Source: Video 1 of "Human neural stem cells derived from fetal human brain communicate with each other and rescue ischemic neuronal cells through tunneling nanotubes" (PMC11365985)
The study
The authors use non-immortalised human neural stem cell lines, derived from fetal brain tissue and grown as floating clusters (neurospheres). They ask whether these cells communicate through tunneling nanotubes, which are long, thin membrane bridges containing F-actin that physically join distant cells, and whether such contact matters for neuron-like cells after a model of ischaemia.

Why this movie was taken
It belongs to the part of the study on cells migrating out of neurospheres. Whole, live, untreated neurospheres were seeded on Cultrex-coated glass and filmed by time-lapse phase contrast at 37 °C and 5% CO2. The movie is a single greyscale panel with no fluorescent marker. It has no printed clock or scale bar; the frame interval and the time after seeding at which filming began are not stated for this movie. The text cites Videos 1 and 2 together for this experiment, so what distinguishes them is unsure.

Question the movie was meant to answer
As cells migrate from a neurosphere, are there thin bridge-like connections between them, and if so, how do they behave over time?

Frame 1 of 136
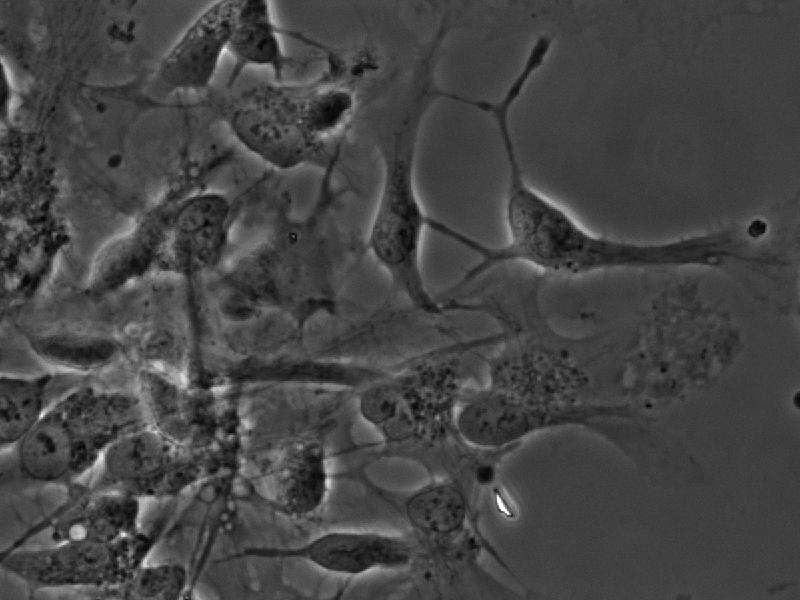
Human neural stem cells have left a neurosphere and are spreading over Cultrex, a basement-membrane-like matrix that gives their integrins something to grip. The crowded, overlapping cells on one side probably lie toward the sphere, and the bare substrate opposite is the direction of advance. In other systems, such cells move by extending an actin-driven leading process, anchoring it, then pulling the nucleus and soma forward. Tunneling nanotubes are thought to arise either when touching cells part and draw out a thread or when a filopodium-like protrusion reaches across (PMC13237313). The movie asks whether such links appear here, and how long they last.

Migration is already well under way. Some cells are spindle-shaped, others are flat and granular around nuclei with distinct nucleoli, so the population is mixed in shape, perhaps in state. At the outer edge, one cell sends a broad process into the free space and a slender branched one from its other side. Its neighbour meets it through a thin strand to that branch point and through a thicker, forked process: one arm reaches the neighbour's soma, the other runs down toward the neighbour's trailing tip, where a process from the crowd also touches. These taper and branch, so they could be ordinary neurite-like processes in contact; phase contrast shows neither F-actin nor membrane continuity. In the crowd, overlapping cells and vesicle-like bodies obscure individual connections.

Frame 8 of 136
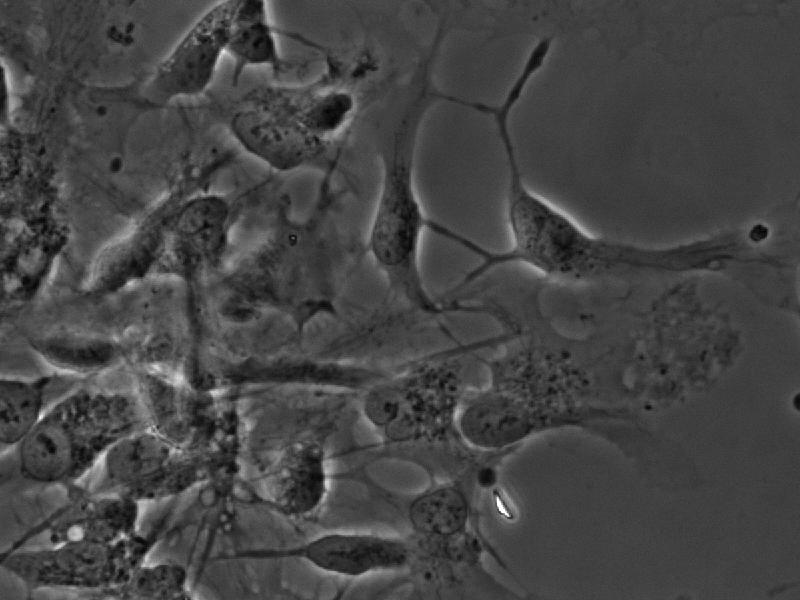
A spindle-shaped cell at the lower margin of the crowd makes a new contact. Its thin process stops just short of a neighbouring cell's process at first, then lengthens and touches it within a few frames. An actin-driven tip reaching across is the likeliest cause. It matches one of the ways a bridge can begin, but touch alone does not show that the membranes have joined.

The two cells at the outer edge keep both links. Their nuclei move apart by only about 3%, so the links are barely tested by pulling. Their persistence fits anchored processes or a tunneling nanotube equally well. The base of the outer cell's broad process loses its dark, thick outline and flattens, as if it were being spread against the matrix near the soma. Beneath the neighbour's trailing tip, a fine thread becomes distinct and meets a straight process of the crowd, possibly as a new filopodium or a retraction fibre. In the crowd, granules rearrange within cells whose outlines hardly change, probably organelle traffic along microtubules.

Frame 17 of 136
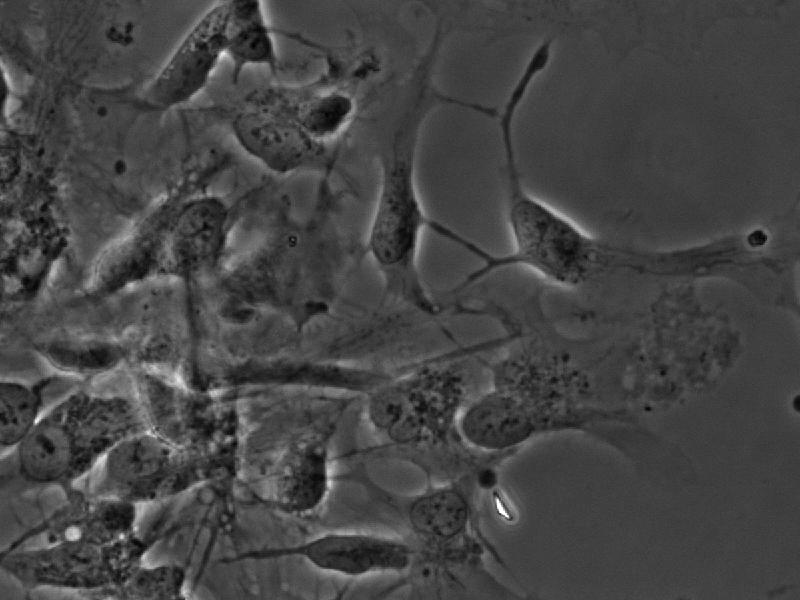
Two contacts in and near the crowd are lost while the outer pair stays joined. The spindle-shaped cell's thin process lets go of the neighbouring process it had touched, and its tip thickens into a small knob as it starts to draw back. The crowd process that met the neighbour's trailing tip separates from it gradually, leaving a widening gap and a small round body at the tip. Weak adhesions probably give way to actomyosin contraction here, so touching does not by itself make a lasting connection.

The outer pair's thin strand and thicker forked process hold, with their junctions shifting slightly toward the outer soma. This stability still cannot separate a continuous membrane bridge from two processes that merely touch. No bulge can be followed from one cell to the other, so cargo transfer is not shown.

The outer cell's broad process keeps flattening near the soma, and lengthwise striations remain clear farther out, consistent with cytoskeletal reorganisation under a thinning sheet. The fine thread below the neighbour's trailing tip still reaches the straight process of the crowd. Granules continue to rearrange around largely fixed nuclei.

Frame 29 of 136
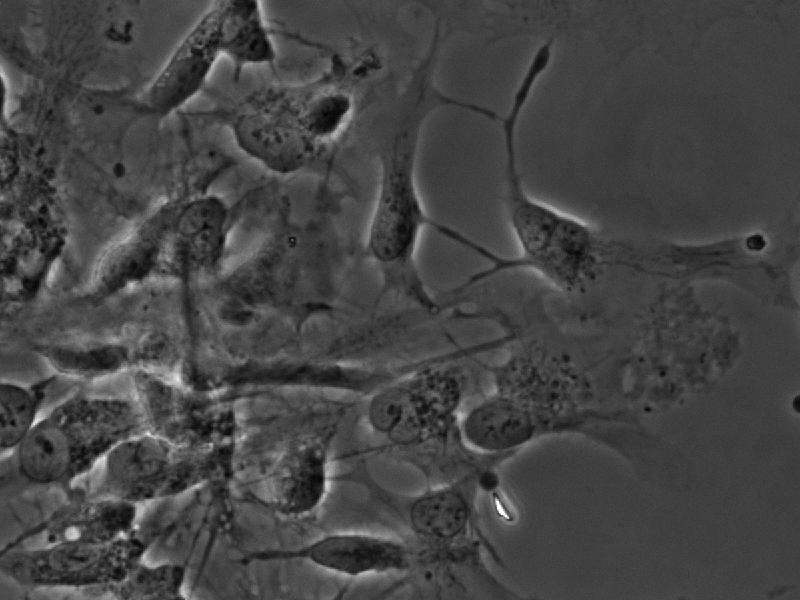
The outer cell is advancing slowly and spreading. Its nuclear region moves by roughly a sixth of a nuclear diameter toward the broad process. From the base of that process a very thin sheet pushes out over the bare matrix, a lamellipodium probably driven by branched actin. Its granules gather along the lower side of the soma and at the base of the process, perhaps carried by microtubule motors. As they shift and the cell changes shape, two rounded, nucleus-like compartments become distinguishable beside each other, each with dark nucleolus-like spots. No division figure is seen.

Both links to the neighbour survive, although the neighbour's nucleus also creeps away from its trailing tip and the distance between the two nuclei grows by about 4%. The fork of the thicker process is pulled toward the outer cell, and the arm next to the neighbour's soma begins to pale. These contacts therefore tolerate slight pulling, though that does not show the membranes are continuous.

At the lower margin of the crowd, the spindle-shaped cell draws its freed process in while its soma stays nearly in place, leaving a faint fibre beyond the tip. Actomyosin contraction after release from the matrix would explain this. No new bridge forms.

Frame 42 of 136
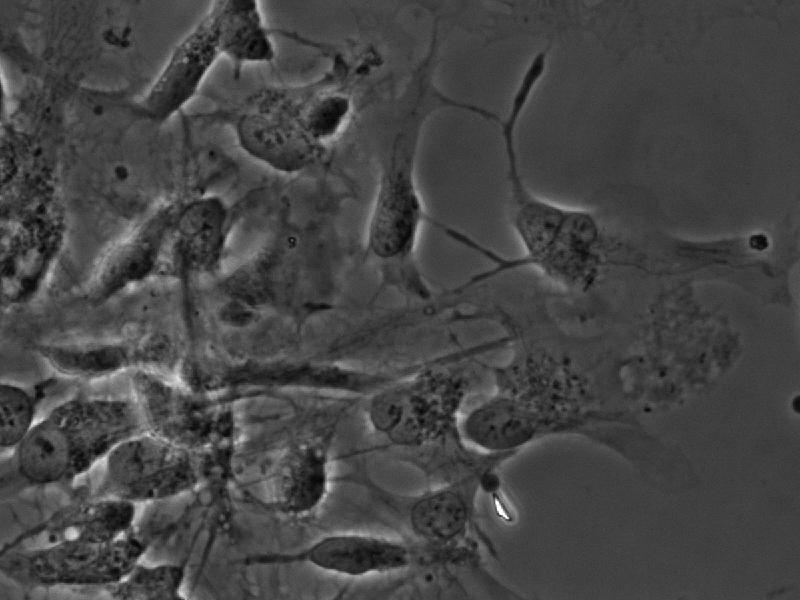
The outer cell rounds its soma while its thin lamellipodium spreads farther over the bare matrix beside the broad process. The two nucleus-like compartments now stand out with a clear seam between them: it may be one binucleate cell, a deeply lobed nucleus or two tightly apposed cells. Since no division figure has appeared, I would not call it mitosis. The granules remain clustered beside the compartments, toward the broad process.

The neighbour draws in the tip of its trailing process and leaves the small rounded body beyond it, probably a membrane remnant at a released adhesion. The margin beside the tip hollows into an arch between a few fine spikes, as sheets do when they retract between anchor points. Its nucleus moves a little farther from the tip, as expected if the rear is being pulled up by actomyosin. The outer cell's slender process also shortens at its free tip.

Both links survive as the nuclei part further. On the thicker one, the stretch beside the neighbour's soma narrows to a faint thread, so a mid-strand swelling stands out and shifts toward the outer cell. That suggests redistribution of membrane or cytoplasm along the strand; it gives no evidence of cargo transfer.

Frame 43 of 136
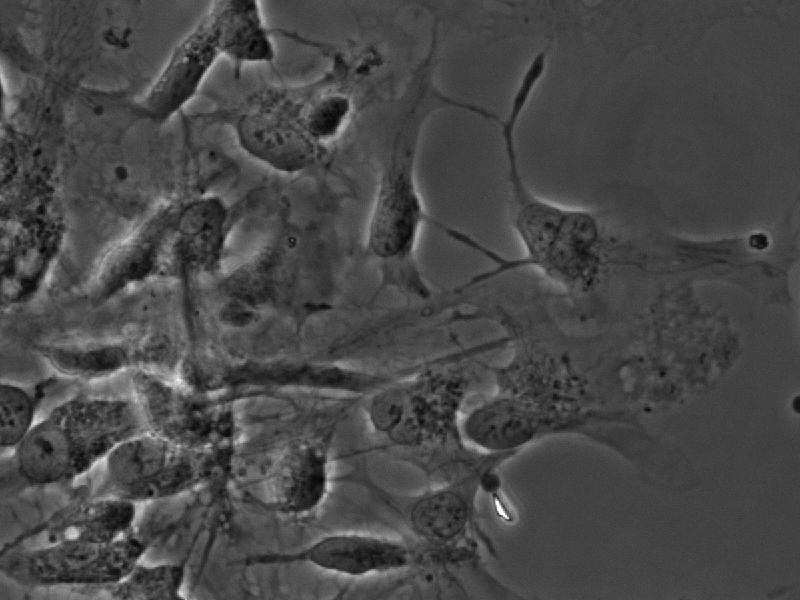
Nothing that bears on the bridges changes over this single frame interval, which is too short to tell slow movement from rest. The outer pair keeps both links, with the same attachment points, and the mid-strand swelling on the thicker one has not measurably travelled. The seam between the two nucleus-like compartments in the outer cell also persists, so it is not a one-frame effect, but there is still no sign of division.

The small changes are inside the crowded cells, where dark granules shift slightly while cell borders and most nuclei stay put. That fits short-range organelle movement, probably motor-driven along microtubules. In one of these cells the far edge of the nucleus becomes easier to make out, perhaps because overlying granules moved aside or the nucleus turned slightly; a brief change in brightness or focus could do the same. No bridge forms or breaks.

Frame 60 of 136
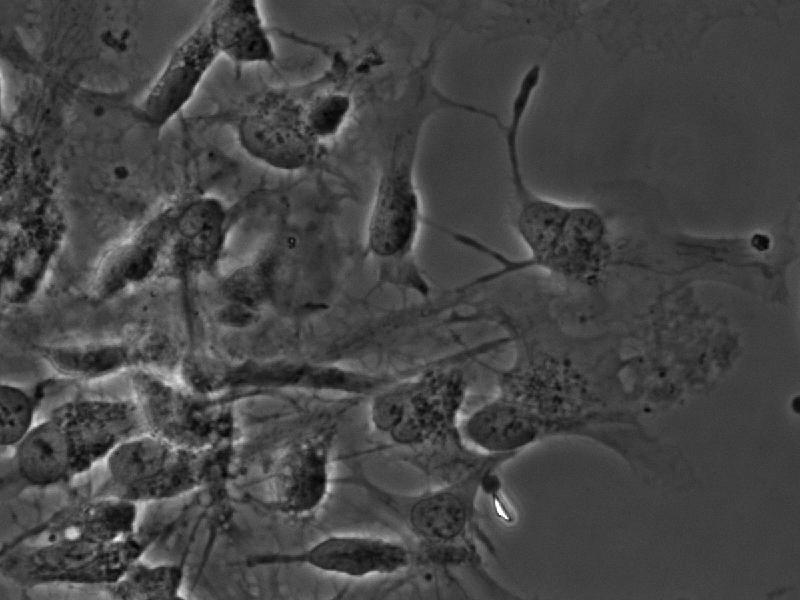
The thicker link between the outer pair is being remodelled unevenly. The stretch next to the neighbour's soma is now a fine, faint thread, while the part from the mid-strand swelling to the outer cell stays robust. The swelling sits closer to the outer cell, so that cell may be drawing its own arm back and leaving a thread behind, or the strand may be stretching as the outer soma edges toward its broad process. This displacement is not evidence of cargo delivery. The thread still spans the gap, so I would not call it broken. The fork's lower arm runs on in line with a long process of the crowd, which may be a further contact or only overlap.

The outer cell's slender process shortens clearly at its free tip, probably by actomyosin contraction after weak adhesions release. The thin strand at its branch point holds, but its last stretch becomes finer and kinked as the branch point is pulled toward the soma. The lamellipodium beside the broad process has almost stopped advancing. The seam between the two nucleus-like compartments remains distinct, with granules below them, so their identity stays open. In the crowd, granules rearrange around nearly stationary nuclei.

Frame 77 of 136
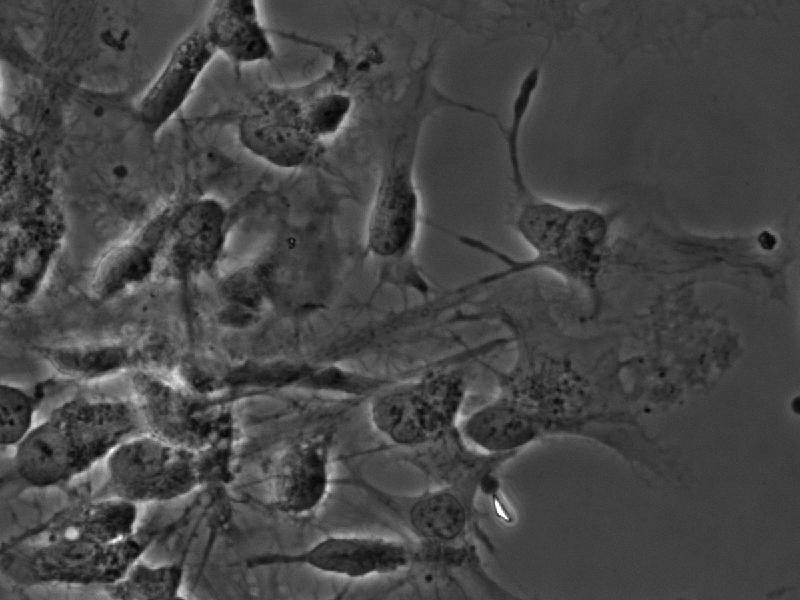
The outer cell is testing another direction. It pushes out a short process from the underside of its soma, away from both links, over the later part of the interval. Dark granules sit packed at its base, where some already lay, and few if any enter the thin part. Actin probably drives the protrusion, with organelles lagging behind. The soma itself hardly moves.

Both links to the neighbour hold. On the thicker one, the fork's angle narrows as its junction slides closer to the outer soma, and the swelling shifts slightly the same way. The fine stretch toward the neighbour still spans the gap, which suggests the strand is being reeled in under tension rather than carrying cargo.

At the neighbour's trailing end, the membrane arches deepen a little between fine spikes that stay anchored, as retraction fibres do. At the edge of the crowd, a flat cell also pulls back the margin of its thin fan and leaves fine fibres on the matrix, so slow withdrawal is not confined to the outer pair. No new cell-to-cell bridge is evident.

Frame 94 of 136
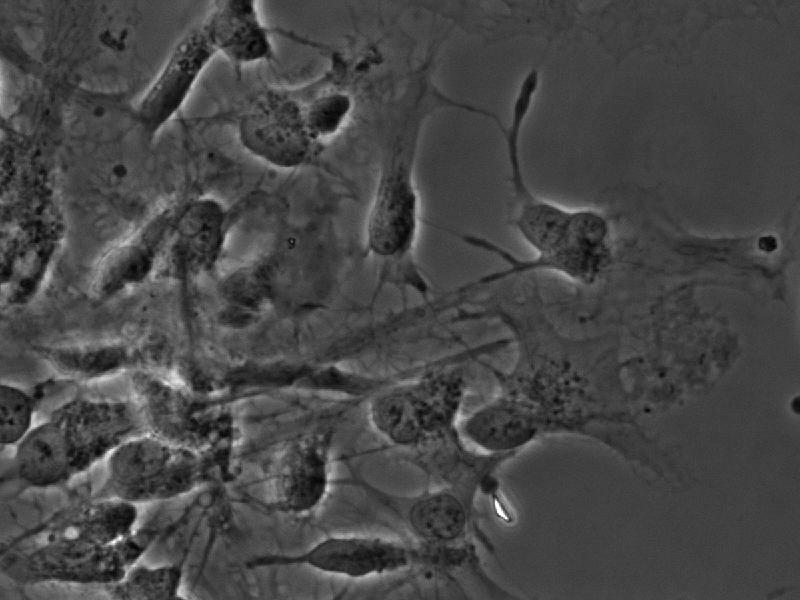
The outer cell abandons the short process it had begun on its underside. The process shortens progressively over the interval until only a granule-filled bulge remains at the soma, with the dark granules drawn up beside the two nucleus-like compartments. This protrusion was therefore exploratory. It probably failed to build lasting adhesions, so actomyosin contraction outpaced actin assembly, and the organelles at its base returned with the cytoplasm.

Both links to the neighbour outlast this protrusion. On the thicker one, the swelling creeps slightly further toward the outer soma while a faint thread still spans the gap. That continues the slow reeling-in or stretching, and still does not show cargo delivery or membrane continuity. The strand at the slender process's branch point holds its position.

A fine thread reappears below the neighbour's trailing tip. It runs from the tip across the long crowd process and in line with the earlier thread to the straight process beyond. It could be a filopodium reaching along that path, or a retraction fibre that has been pulled taut and become visible; crossing lines could also mimic one thread. It is a candidate bridge, not a proven one. In the crowd, granules shift within and around cells whose nuclei barely move.

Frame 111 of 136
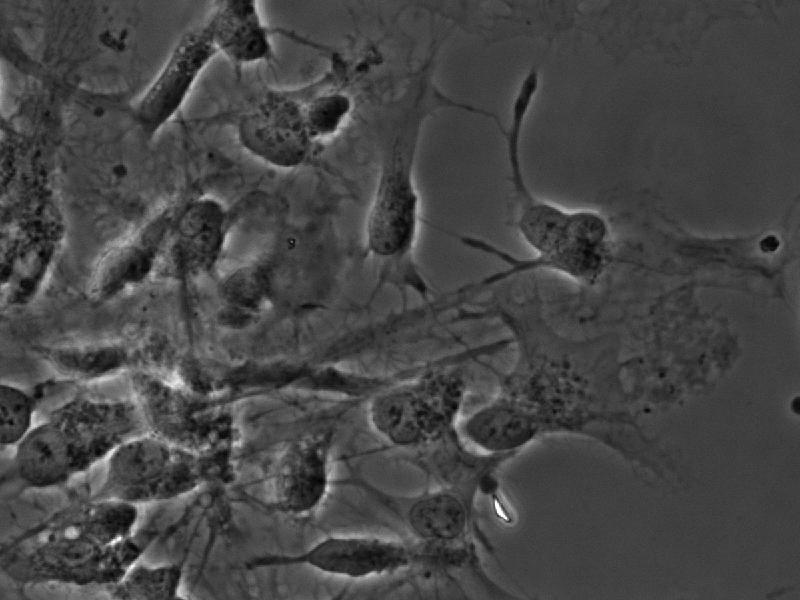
The system is mostly holding steady: the outer pair keeps both links, and neither cell body advances. The thicker process keeps its mid-strand swelling at nearly the same position, with the faint thread still reaching toward the neighbour, so the slow reeling-in or stretching I described has stalled or become too small to follow. Adhesions and actomyosin tension are probably close to balance again. The outer cell does not rebuild its abandoned underside process; its granules stay packed beside the two nucleus-like compartments, which supports that protrusion having been exploratory.

Most remaining activity is organelle movement in the crowd. Where several cells overlap, dark granules and paler vesicle-like bodies rearrange around nuclei that hardly move, probably through motor-driven transport. Because these cells lie over one another, I cannot tell whether any granule crosses a cell boundary. No new bridge forms and none visibly breaks, so the existing contacts look durable, but their membrane continuity remains untested.

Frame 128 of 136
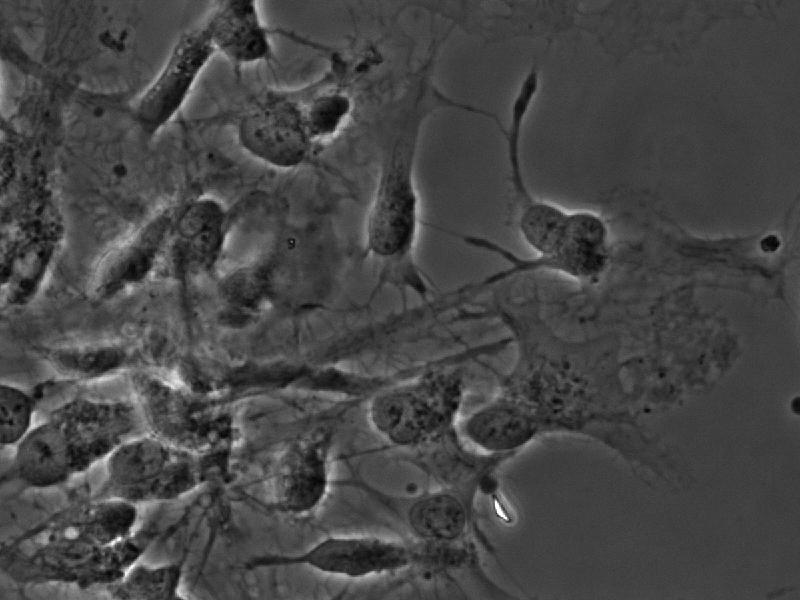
The outer cell finishes taking back its abandoned underside process: the remaining bulge flattens into a smoother cell border, and its granules pack more tightly against, and partly over, the nucleus-like compartment nearer the broad process. One small dark body stays behind just outside the new border, either a granule-filled scrap of the old protrusion still joined by a thin sheet or a piece left on the matrix. Cortical actomyosin tension is probably rounding that edge while organelles return toward the cell centre. The two compartments stay distinct and no division figure appears.

Both links still hold. The fork, the swelling on the thicker one and the two nuclei keep their places, with the fine thread still reaching toward the neighbour, so the reeling-in or stretching remains stalled and nothing suggests cargo delivery.

Within the crowd, granules and pale vesicle-like bodies reshuffle where cells overlap, around nuclei that stay put. A dark round body appears late in the gap between the lower cells and changes place from frame to frame without following any process, so it is probably drifting in the medium and is no evidence of transfer. No bridge visibly forms or breaks.

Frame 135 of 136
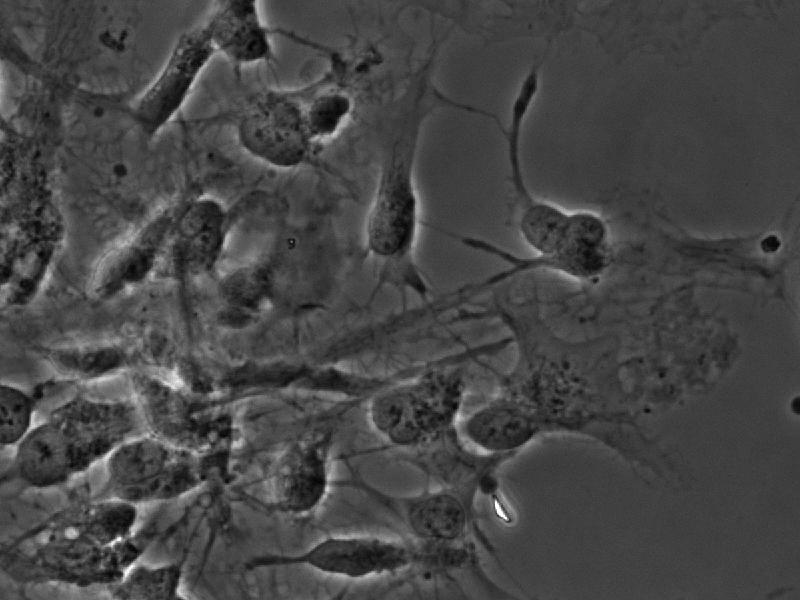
The migrating cells are close to rest as the movie nears its end: the outer pair keeps both links and neither soma advances. The swelling on the thicker link shows no further movement toward the outer cell, so the slow reeling-in or stretching has stopped or is too small to follow. The granules stay packed beside the nucleus-like compartments, which remain distinct without a division figure.

The dark round body in the gap between the lower cells moves on to the edge of the gap, then back, blurring and vanishing within a few frames without following a process. That fits a floating particle or vesicle leaving focus rather than cargo passing between cells. In the crowd, granules and rounded vesicle-like bodies still shift slightly around fixed nuclei, probably through motor-driven transport.

Over the movie, the outer pair's contacts outlast protrusions that grow and retract, while other touches near the crowd were made or lost. Whether the lasting ones are open tunneling nanotubes or touching processes would need F-actin labelling and a transfer assay.

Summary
Migratory neural stem cells from a neurosphere grip the matrix, extend actin-driven processes and pull against them. Here that machinery moves somata slowly and keeps remaking contacts. There is no clock, so times are frame numbers. At frame 1, the outer cell has a broad process, a thin strand and a forked link to its neighbour. Between about frames 1 and 77 its nuclear region moves roughly half a nuclear diameter toward the free space and the neighbour creeps the other way, so their nuclei part by about 15% in all; after about frame 94 both are still. The base of the broad process flattens, and a thin lamellipodium spreads from about frame 17 to 42. The slender process shortens mostly from about frame 35 to 77, and the neighbour draws in its trailing end, leaving fine spikes by frame 42. The thicker link thins beside the neighbour from about frame 17 to 42, and its swelling moves toward the outer cell. A short underside process grows from about frame 66 and is mostly withdrawn by 94. Both links remain at frame 135. Tension probably drives these changes, but no force was measured.

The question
The movie answers partly. Thin bridge-like connections are visible in frame 1, and both between the outer pair persist to frame 135. The thin strand is pulled along with its branch point, and becomes finer and kinked, but holds. The thicker link becomes a faint thread beside the neighbour, so persistence does not mean constant shape. Its lower fork lines up with a long process of the crowd, which may be contact or overlap. Other contacts are short-lived: a spindle-shaped cell's process touches a neighbouring process by about frame 5 and lets go by about 17, and a crowd process parts from the neighbour's trailing tip by about frame 20. From about frame 88, a fine thread again runs from that tip toward the crowd. I saw no cargo crossing. Video 2 shows the same field and frames with two fluorescent signals, whose identity I could not confirm. One fills both links and stays faintly above background in the thread at first, fading later. The other, concentrated around the nuclei, reaches about halfway along the thicker link's upper arm at frame 1 and draws back toward the fork by about frame 60; it is not seen crossing to the neighbour. That suggests this arm belongs to the outer cell. Tunneling nanotubes remain possible, not demonstrated.

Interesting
First, two nucleus-like compartments become clear in the outer cell without a visible division (from about frame 17 to 42, as granules shift and the soma rounds). Traces of the seam are present from the first frames, so they were probably there throughout. It could be binucleate, have a lobed nucleus or be two apposed cells. I am confident of the compartments, not their identity. Live DNA and membrane labels with z-stacks would distinguish these.

Second, the thicker link thins on one side while its swelling shifts toward the outer cell, in step with the nuclei moving apart (mostly frames 17 to 77). The outer cell may be withdrawing its arm and leaving a thread behind, much as dislodgement is proposed to draw out nanotubes (PMC13237313). I am fairly confident of the remodelling, less of its cause. Laser cutting, myosin inhibition and a membrane-continuity test could address it.

Third, some contacts last while others fail within tens of frames, although all look alike when they are made. Adhesion to the partner, adhesion to the matrix or true membrane fusion could decide which survive; the movie cannot say. Following many contacts with a cadherin label, an F-actin label and a transfer assay would test it.

